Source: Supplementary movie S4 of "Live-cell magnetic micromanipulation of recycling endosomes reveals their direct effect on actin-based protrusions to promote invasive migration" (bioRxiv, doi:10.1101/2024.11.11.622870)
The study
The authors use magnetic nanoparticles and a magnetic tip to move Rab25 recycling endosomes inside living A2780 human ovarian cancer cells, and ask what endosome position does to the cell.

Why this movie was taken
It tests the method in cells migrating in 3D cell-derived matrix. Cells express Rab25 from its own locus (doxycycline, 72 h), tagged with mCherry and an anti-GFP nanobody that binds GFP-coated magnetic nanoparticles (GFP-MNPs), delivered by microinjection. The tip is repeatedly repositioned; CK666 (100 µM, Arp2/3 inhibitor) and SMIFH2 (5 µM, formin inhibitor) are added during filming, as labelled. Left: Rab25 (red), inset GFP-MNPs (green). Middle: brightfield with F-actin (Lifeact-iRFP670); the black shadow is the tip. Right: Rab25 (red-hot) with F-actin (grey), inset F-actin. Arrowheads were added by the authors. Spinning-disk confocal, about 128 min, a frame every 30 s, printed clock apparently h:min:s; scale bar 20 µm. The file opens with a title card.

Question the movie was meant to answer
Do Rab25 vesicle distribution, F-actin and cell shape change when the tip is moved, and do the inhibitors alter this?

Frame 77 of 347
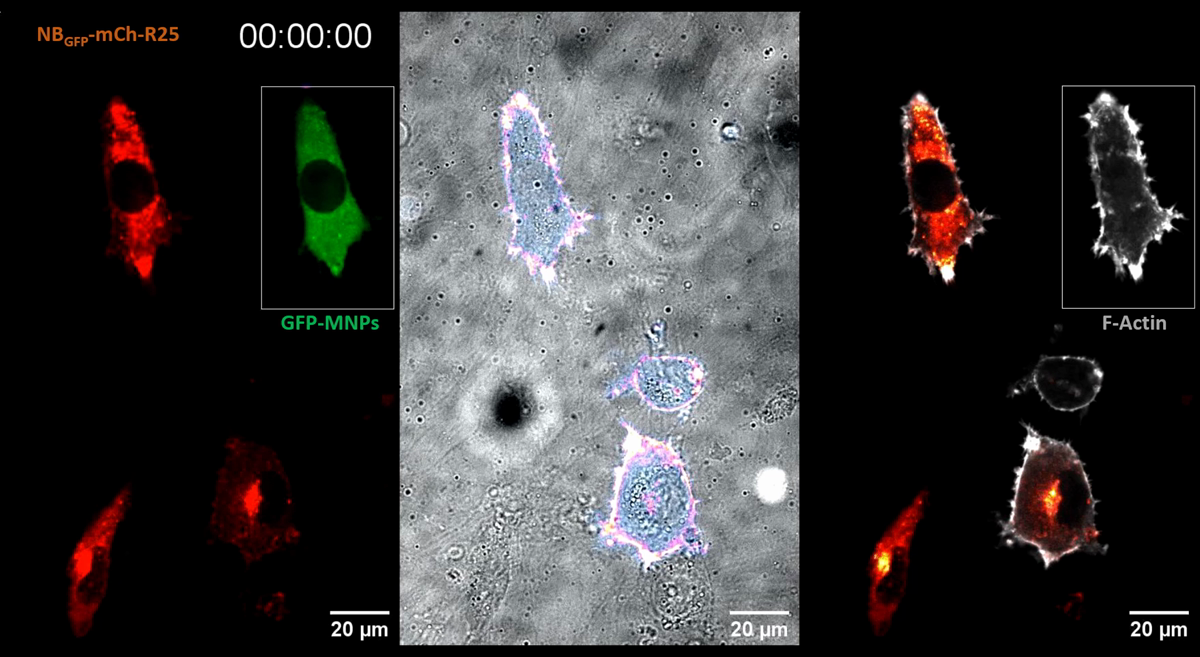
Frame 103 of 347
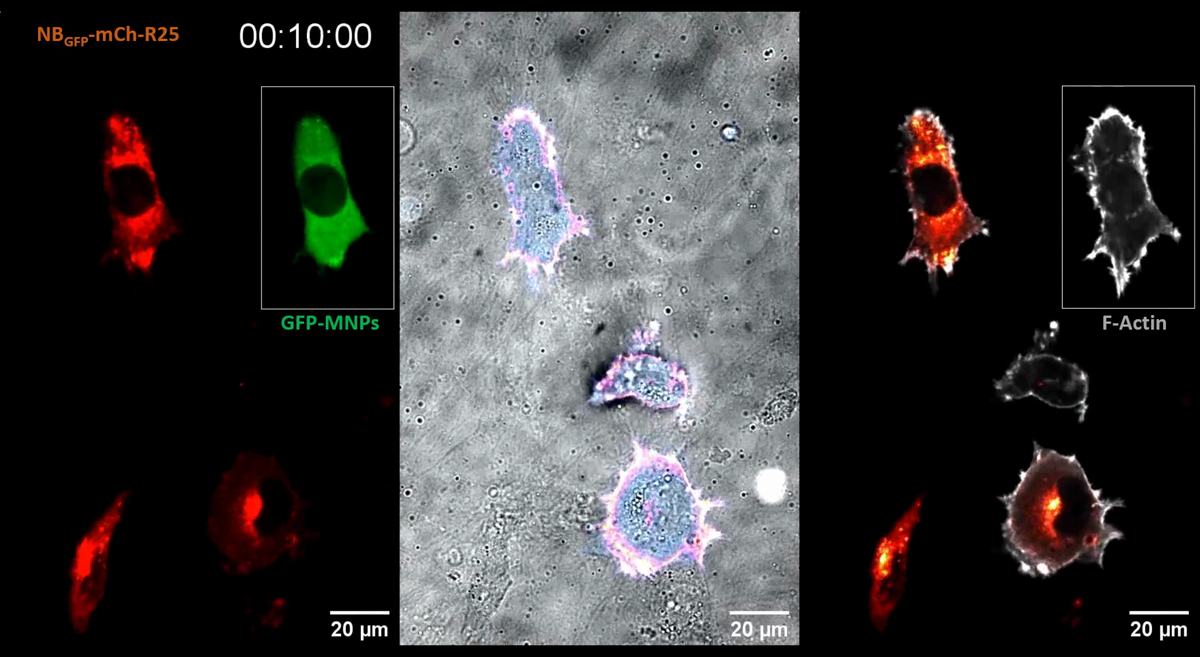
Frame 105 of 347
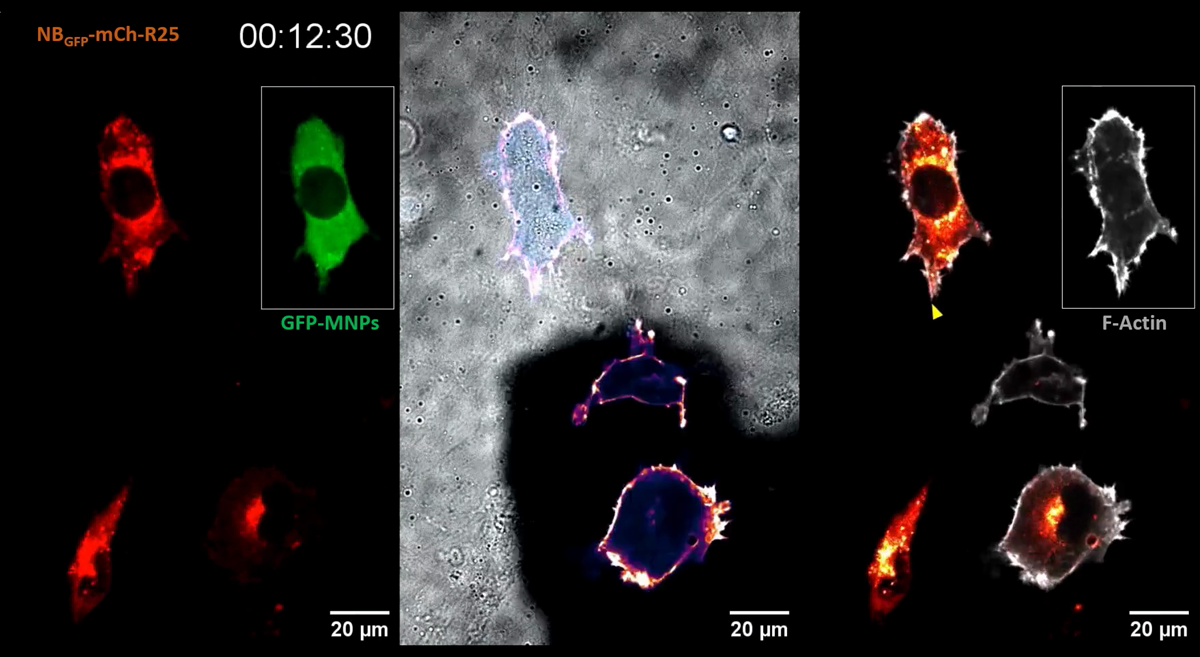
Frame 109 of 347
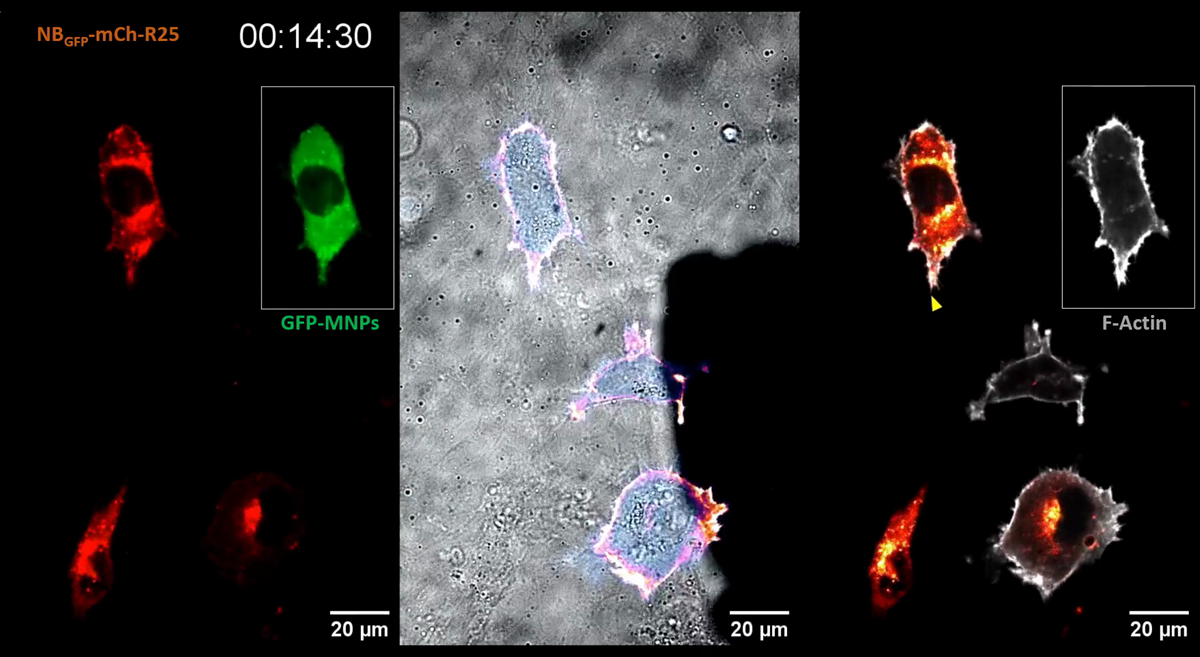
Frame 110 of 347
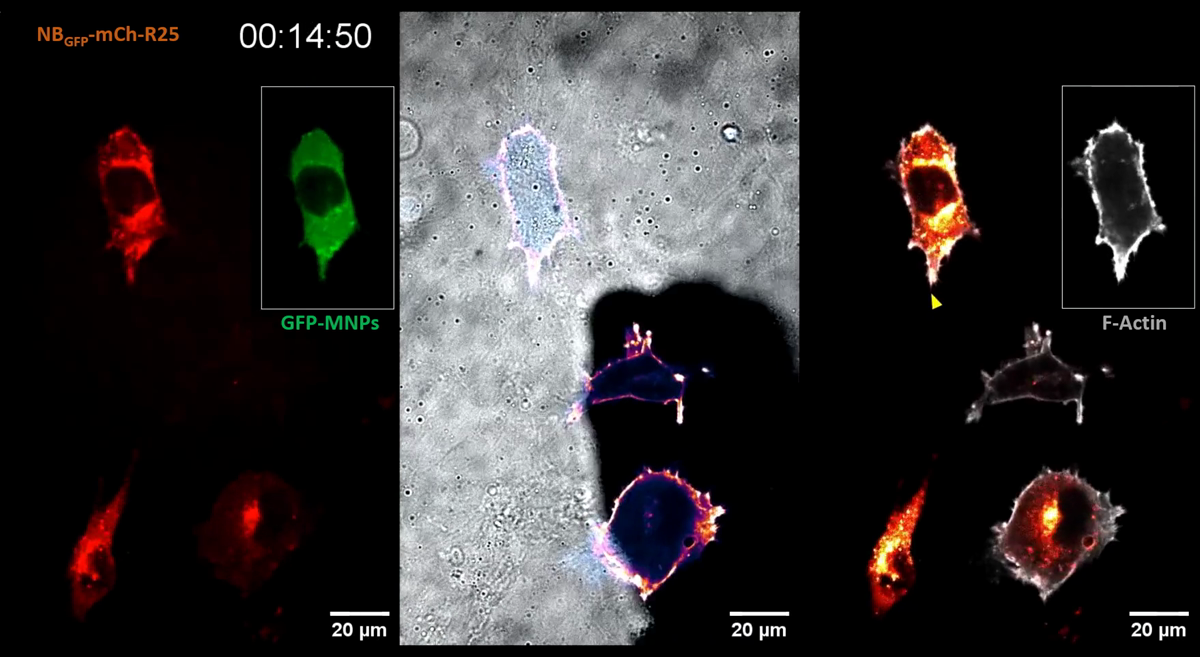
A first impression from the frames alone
A Lifeact patch at the Rab25 compartment seems to disappear around CK666 addition while Rab25 stays bright. Seen: in the shadowed views a small F-actin signal sits beside the nucleus, where the Rab25 cluster lies (for example 105-169, fainter by 198-204). By 214-258 the cell interior looks empty in Lifeact, although the cortex and the Rab25 cluster remain bright. Persistent Rab25 argues against simple bleed-through. Known: WASH activates Arp2/3 on endosomes and makes branched actin there. Inference: an Arp2/3-dependent actin pool on the recycling compartment may be lost, so CK666 could alter the endosomes themselves and not only the protrusions. A focus change at the restart and fading before CK666 are the main alternatives.

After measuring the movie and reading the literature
Endosome actin patch gone at drug restart
In one film (one drug addition), an actin patch on one cell's cluster of Rab25 recycling endosomes stays bright for about 48 minutes, is gone when filming restarts with the Arp2/3 blocker CK666, and does not return, while the endosome cluster stays; whether the drug or a change of focus did this is untested.

No vehicle control, z-stack or second drug addition exists in the material I could open, so the cause of this loss is untested. The loss itself is real.

The large cell beside the manipulated one holds a compact cluster of Rab25 recycling endosomes next to its nucleus, with a granular actin patch on it. Relative to nearby cytoplasm its Lifeact signal stays between 1.83 and 2.81 from frame 105 to 204, with no fading before CK666. In the first fully dark frames afterwards it is 1.06, and it never exceeds 1.21 again. The Rab25 cluster and the cortex stay bright. This is 1 of 1 cell with a measurable cluster patch. The other two Lifeact cells also have fewer internal actin spots after the cut, but one was judged by eye and regains some, and the other was already declining. All three share one drug addition.

The loss falls at the 204/205 cut, where the CK666 label appears. Is it focus? Two earlier restarts changed the Rab25 cluster's fine structure as much or more (0.89 and 0.85, against 0.90) and kept the patch; so did most of the left-strip brightfield comparisons. But the evidence is mixed. Two other restarts changed far less (0.96), the top brightfield strip drifts to 0.81, and the faint Rab25 background dims at the cut. In drug-free movie S2, actin puncta of one cell come and go between blocks. Bleaching, bleed-through and rescaling fit poorly.

In the authors' fig. S3A, actin-spot clusters in at least two cells at 75:53 are absent at 80:13 with CK666. This is by eye, with possible re-focus, and another cell there lost spots before the drug.

The paper describes actin around perinuclear Rab25 endosomes and ties it to the formin FMNL1. Its fixed-cell test after 4 h of CK666 finds no significant change in Rab25:actin overlap, and a drop with SMIFH2. That speaks against the finding, unless the pool recovers over hours, which is inference.

CK-666 is known to strip endosomal actin within 30 s in COS-7 cells, and to lower centrosomal actin in lymphocytes. The movie cannot separate these two sites and says nothing about WASH. I put an acute CK666 effect at about 62%, a focus change at about 27%. If real, it is a new case of a known kind, and a caution that CK666 may alter actin at the endosomes while protrusion continues.

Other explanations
1) Focus or plane shift at the restart, about 27%. For: the 'against' measurements above, altered lower-left protrusions, S2 puncta changing between drug-free blocks, and stress fibres sharpening in fig. S3A with re-focus noted in its legend. Against: two earlier restarts with as much change kept the patch, and it did not return in about 140 frames or at the SMIFH2 restart. 2) Medium exchange, DMSO or another non-specific effect of adding drug, about 6%: no vehicle control. 3) Display or exposure change, about 3%: Rab25 background does drop from 16 to 3, but cortex and cytoplasmic Lifeact do not dim. 4) Bleaching or bleed-through, about 2%: no decline before the step in the large cell, and Rab25 stays bright. Separate from cause: the patch may be centrosomal actin, as centrosome and recycling compartment lie together.

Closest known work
Nearest: PMC9274145 (opened at CK-666 passages): 150 uM CK-666 quickly depletes actin and ARP3 on Rab7 endosome buds in coronin-depleted COS-7, imaged 30 s after drug. Same kind of effect; different endosome and cell. PMC4802043 (opened): CK666 lowers centrosomal F-actin in resting B lymphocytes, also live, WASH contributing and formin inhibition not lowering it; same perinuclear place, different cell. PMC12227070 (opened): published version of this study; perinuclear Rab25 actin, attributed to FMNL1. PMC3380866 (not opened, abstract start): blocking branched actin reorganises WASH domains. PMC7882613 (not opened, abstract start): Arp3 loss raises FMNL2/3. Left as new, if real: acute CK666 sensitivity of actin at the Rab25 cluster in an A2780 cell in 3D matrix, in conflict with fig. S9D.

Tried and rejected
Right-panel separation of Lifeact from Rab25: cluster saturated; whole-mask blue 119 to 81 at the cut, but it rises again to about 88-97 from frame 214 to 289 as the cluster saturates, so not usable as proof. Top cell: actin-vesicle overlap weak before the cut (r 0.05-0.09, mostly within or near the shifted controls), so actin on its vesicles is not shown; actin at bright vesicles fell from -2.1 to -7.7 against a cell mean of about -5, but values of -5.7 and -6.6 also occur before the cut (frames 150, 190), so this step is not specific. Whole-cell top-hat counts were contaminated by cortex and brightfield. Correlation over 103/104 is no control, since brightfield hides the patch before it. The Rab25 mask grows from 472 to about 625 pixels after the cut, which would dilute a small patch a little but not abolish it; in 210-213 the mask is still 472. S5 and S7 were not informative.

